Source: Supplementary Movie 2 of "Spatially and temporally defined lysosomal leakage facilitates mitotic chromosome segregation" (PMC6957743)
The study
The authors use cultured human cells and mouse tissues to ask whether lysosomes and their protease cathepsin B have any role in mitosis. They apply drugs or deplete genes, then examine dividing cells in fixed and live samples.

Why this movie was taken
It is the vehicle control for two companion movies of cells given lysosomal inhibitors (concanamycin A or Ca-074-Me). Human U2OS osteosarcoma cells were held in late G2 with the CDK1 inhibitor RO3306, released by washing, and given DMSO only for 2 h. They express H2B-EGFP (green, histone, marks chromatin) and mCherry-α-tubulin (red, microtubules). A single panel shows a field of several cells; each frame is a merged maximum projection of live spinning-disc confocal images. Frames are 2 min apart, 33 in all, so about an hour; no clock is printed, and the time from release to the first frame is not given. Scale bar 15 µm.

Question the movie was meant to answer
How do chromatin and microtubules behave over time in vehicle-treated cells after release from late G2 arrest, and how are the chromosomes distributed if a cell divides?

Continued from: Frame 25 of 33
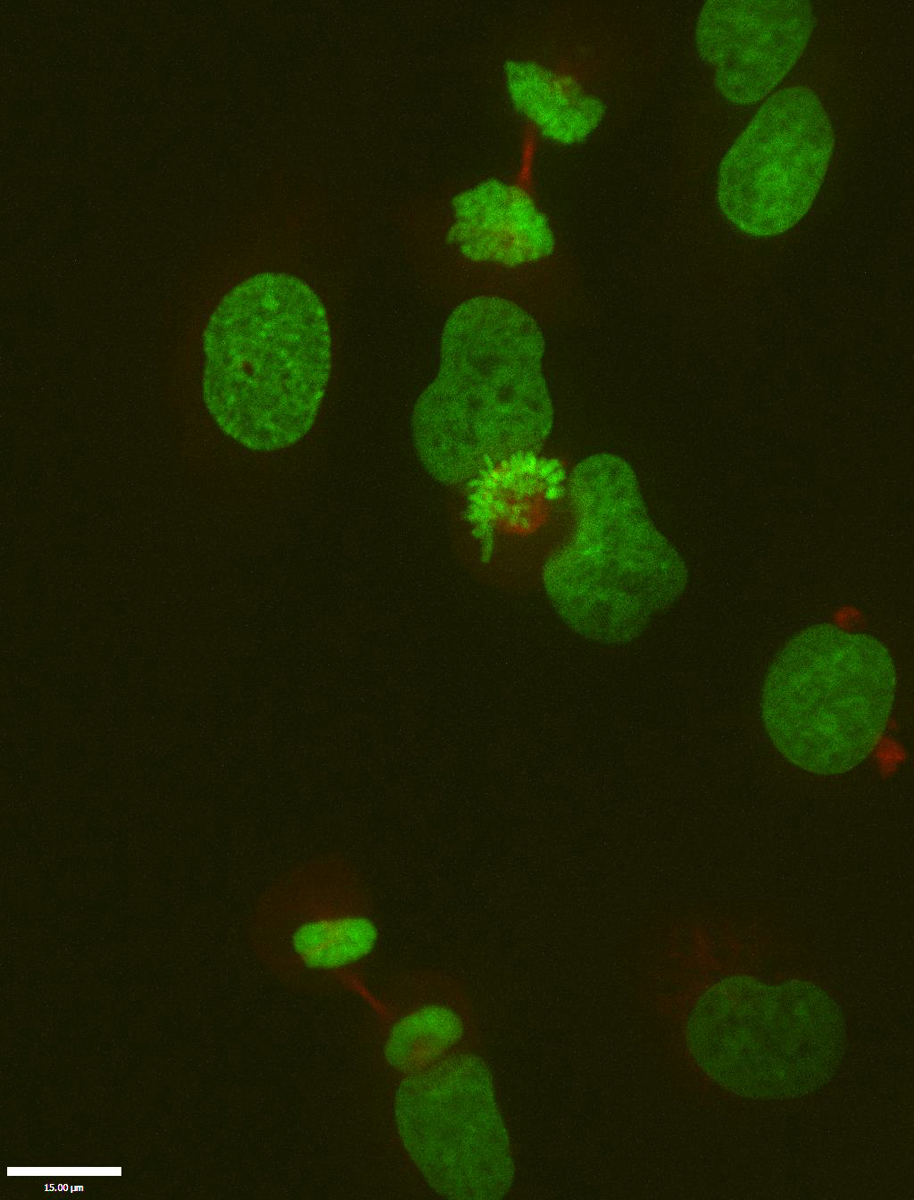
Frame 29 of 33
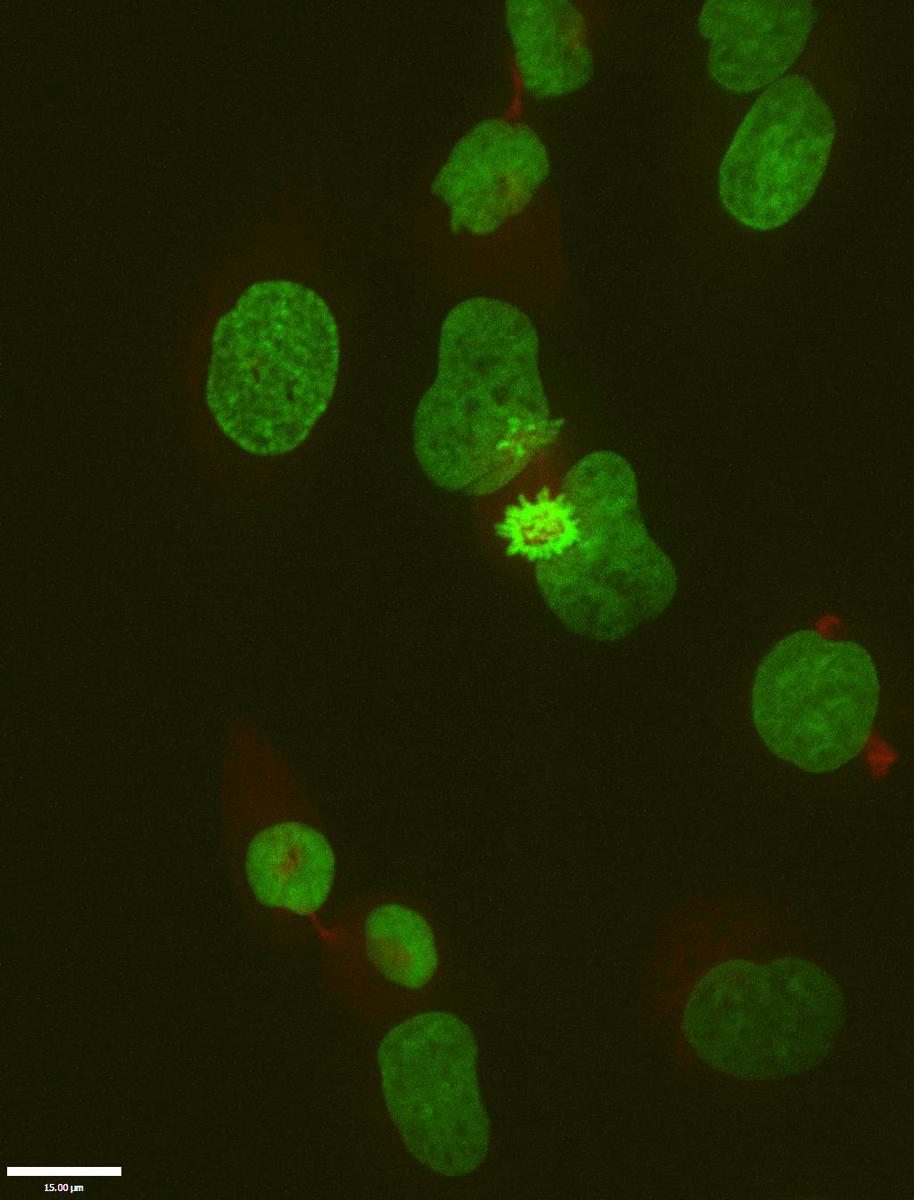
The central cell now separates its sister chromatids, about 40 minutes after inferred envelope breakdown. The open arc first closes into one broad mass with tubulin-rich half-spindles on both sides, which fits a metaphase spindle tilting into side view. That mass then splits within 2 minutes into two sets about 11 µm apart, bridged by trailing H2B-positive strands, as expected after separase cleaves cohesin. By the last frame the sets are about 12 µm apart and the strands have cleared, so no persistent bridge is visible. One set looks dimmer over the neighbouring nucleus, probably because it lies partly outside the imaged depth, so equal sharing remains unproven.

The lower-left daughters' chromatin swells into smoother, more diffuse nuclei, consistent with envelope reassembly and nuclear import. One daughter's cytoplasm extends into a taper, suggesting respreading. The upper daughters decondense too, though one nucleus stays lobed. Tubulin bundles still link both pairs, so abscission has probably not occurred.

A fourth cell, on the left, is probably entering prophase. Its H2B-marked chromatin has gradually coarsened and now has bright grains inside a smooth boundary, about as granular as the upper cell was at the start, while nearby interphase nuclei change far less. Its once widely spread cytoplasm has also drawn in, which could be early rounding. Its envelope is probably intact, as no spindle has formed.

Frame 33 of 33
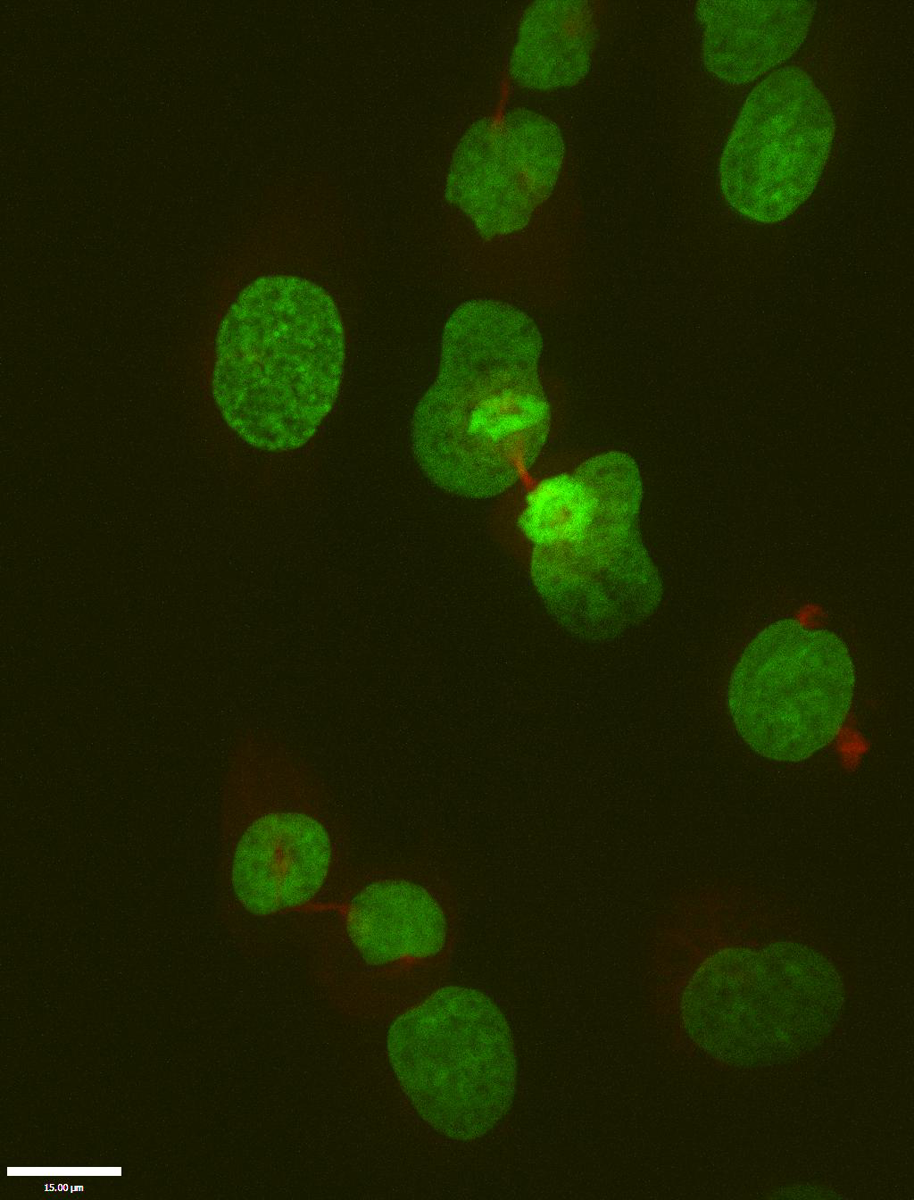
The central cell has moved from anaphase into telophase and is probably dividing its cytoplasm. Its faint sister set brightens within 4 minutes into a full mass, so the earlier dimness was largely depth. Each set now spans about 10 µm, but one is seen nearly edge-on and the other face-on over neighbouring nuclei, so their sizes can be compared only roughly. Their separation levels off near 14 µm while midzone microtubules gather into one narrow bundle, probably compressed by an actomyosin furrow. Chromosome arms draw in until each set is a smoother disc or ring around a tubulin-rich centre, probably a pole, fitting chromatin compaction and the start of nuclear reassembly. No bridge or laggard is visible.

The lower-left daughter nuclei keep swelling, and the upper lobed nucleus loses some of its jaggedness. Thin tubulin bundles still link both pairs, so completed abscission is not shown. The left cell's chromatin stays granular inside a smooth outline, so it is probably still in early prophase and its envelope has not visibly broken down.

All three cells that divided therefore produced two chromosome sets under DMSO without persistent bridges. With only three cells and no chromosome counts, exact sharing and the small body's fate remain unresolved.

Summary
After RO3306 washout, CDK1 can drive chromosome condensation and envelope breakdown, then microtubules align the chromosomes until the checkpoint permits separase to release the sister chromatids. Three of the eleven U2OS cells first in view divided. A fourth, on the left, probably entered early prophase: its chromatin grew granular, clearly so by about 52 min. The other seven kept interphase-like nuclei. The three dividing cells began in prophase, and their envelopes probably broke down at about 8 min (lower-left cell), 14 min (central) and 16–18 min (upper). In each, the H2B-marked chromosomes contracted, then formed a rosette or plate around the tubulin-marked spindle. The upper and lower-left cells both separated their chromatids between 34 and 36 min. The central cell followed between 52 and 54 min, after its spindle apparently tilted from end-on toward side view from about 48 min. Midzone microtubules then narrowed into bundles, consistent with furrow ingression. By 64 min the two earlier pairs had decondensing nuclei and the central pair was in telophase. Bundles still joined all three pairs, so abscission was not shown.

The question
The movie answers this in part. It shows the course of mitosis clearly: condensation (frame 1), spindle assembly (frame 8), rosettes and a plate (frame 17), separation (frames 21 and 29) and daughter nuclei or telophase sets (frames 25 and 33). Each dividing cell produced two chromosome sets, with no persistent bridge or laggard visible. Trailing arms in the upper and central cells cleared within minutes. The lower-left daughter nuclei had similar projected areas by 64 min (about 102 and 108 µm²); the upper pair differed more (about 83 and 111 µm² at 48 min), which viewing angle alone could explain. Equal sharing is not proven: chromosomes were not counted, and the lower-left and central cells were viewed end-on for much of mitosis, with one set partly outside the imaged depth. Three cells give no error rate, and a DMSO control alone cannot show whether lysosomes matter.

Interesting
1. The two end-on cells took roughly 28 and 40 min from inferred envelope breakdown to anaphase, the side-on upper cell 18–20. A side-on control-siRNA cell in the same study took about 24 min. Crowding may tilt spindles and slow attachment, but so few cells make this a weak guess. Vary cell density while tracking spindle angle in full z-stacks with a Mad2 reporter.

2. The upper cell carried a small H2B-positive body around envelope breakdown; it faded beside the plate, and a faint speck lay on the pole side of one daughter at about 46–50 min. It may be a micronucleus passed to that daughter, but the two sightings are not linked, and it could instead have joined the chromosomes. I am moderately sure it predates this division and unsure of its fate. Photoactivatable H2B, with lamin and centromere labels, could follow it.

3. The right-hand cell keeps two large tubulin-positive clumps on opposite sides of an interphase-like nucleus throughout. They could be separated centrosomes in a cell stalled in G2, midbody remnants, or protease-resistant mCherry collected in lysosomes. A similar single clump sits beside an interphase-like nucleus in the concanamycin A movie, so such clumps are not confined to one treatment. Confidence in any one explanation is low. Staining for γ-tubulin, a midbody marker and LAMP1 would distinguish them.

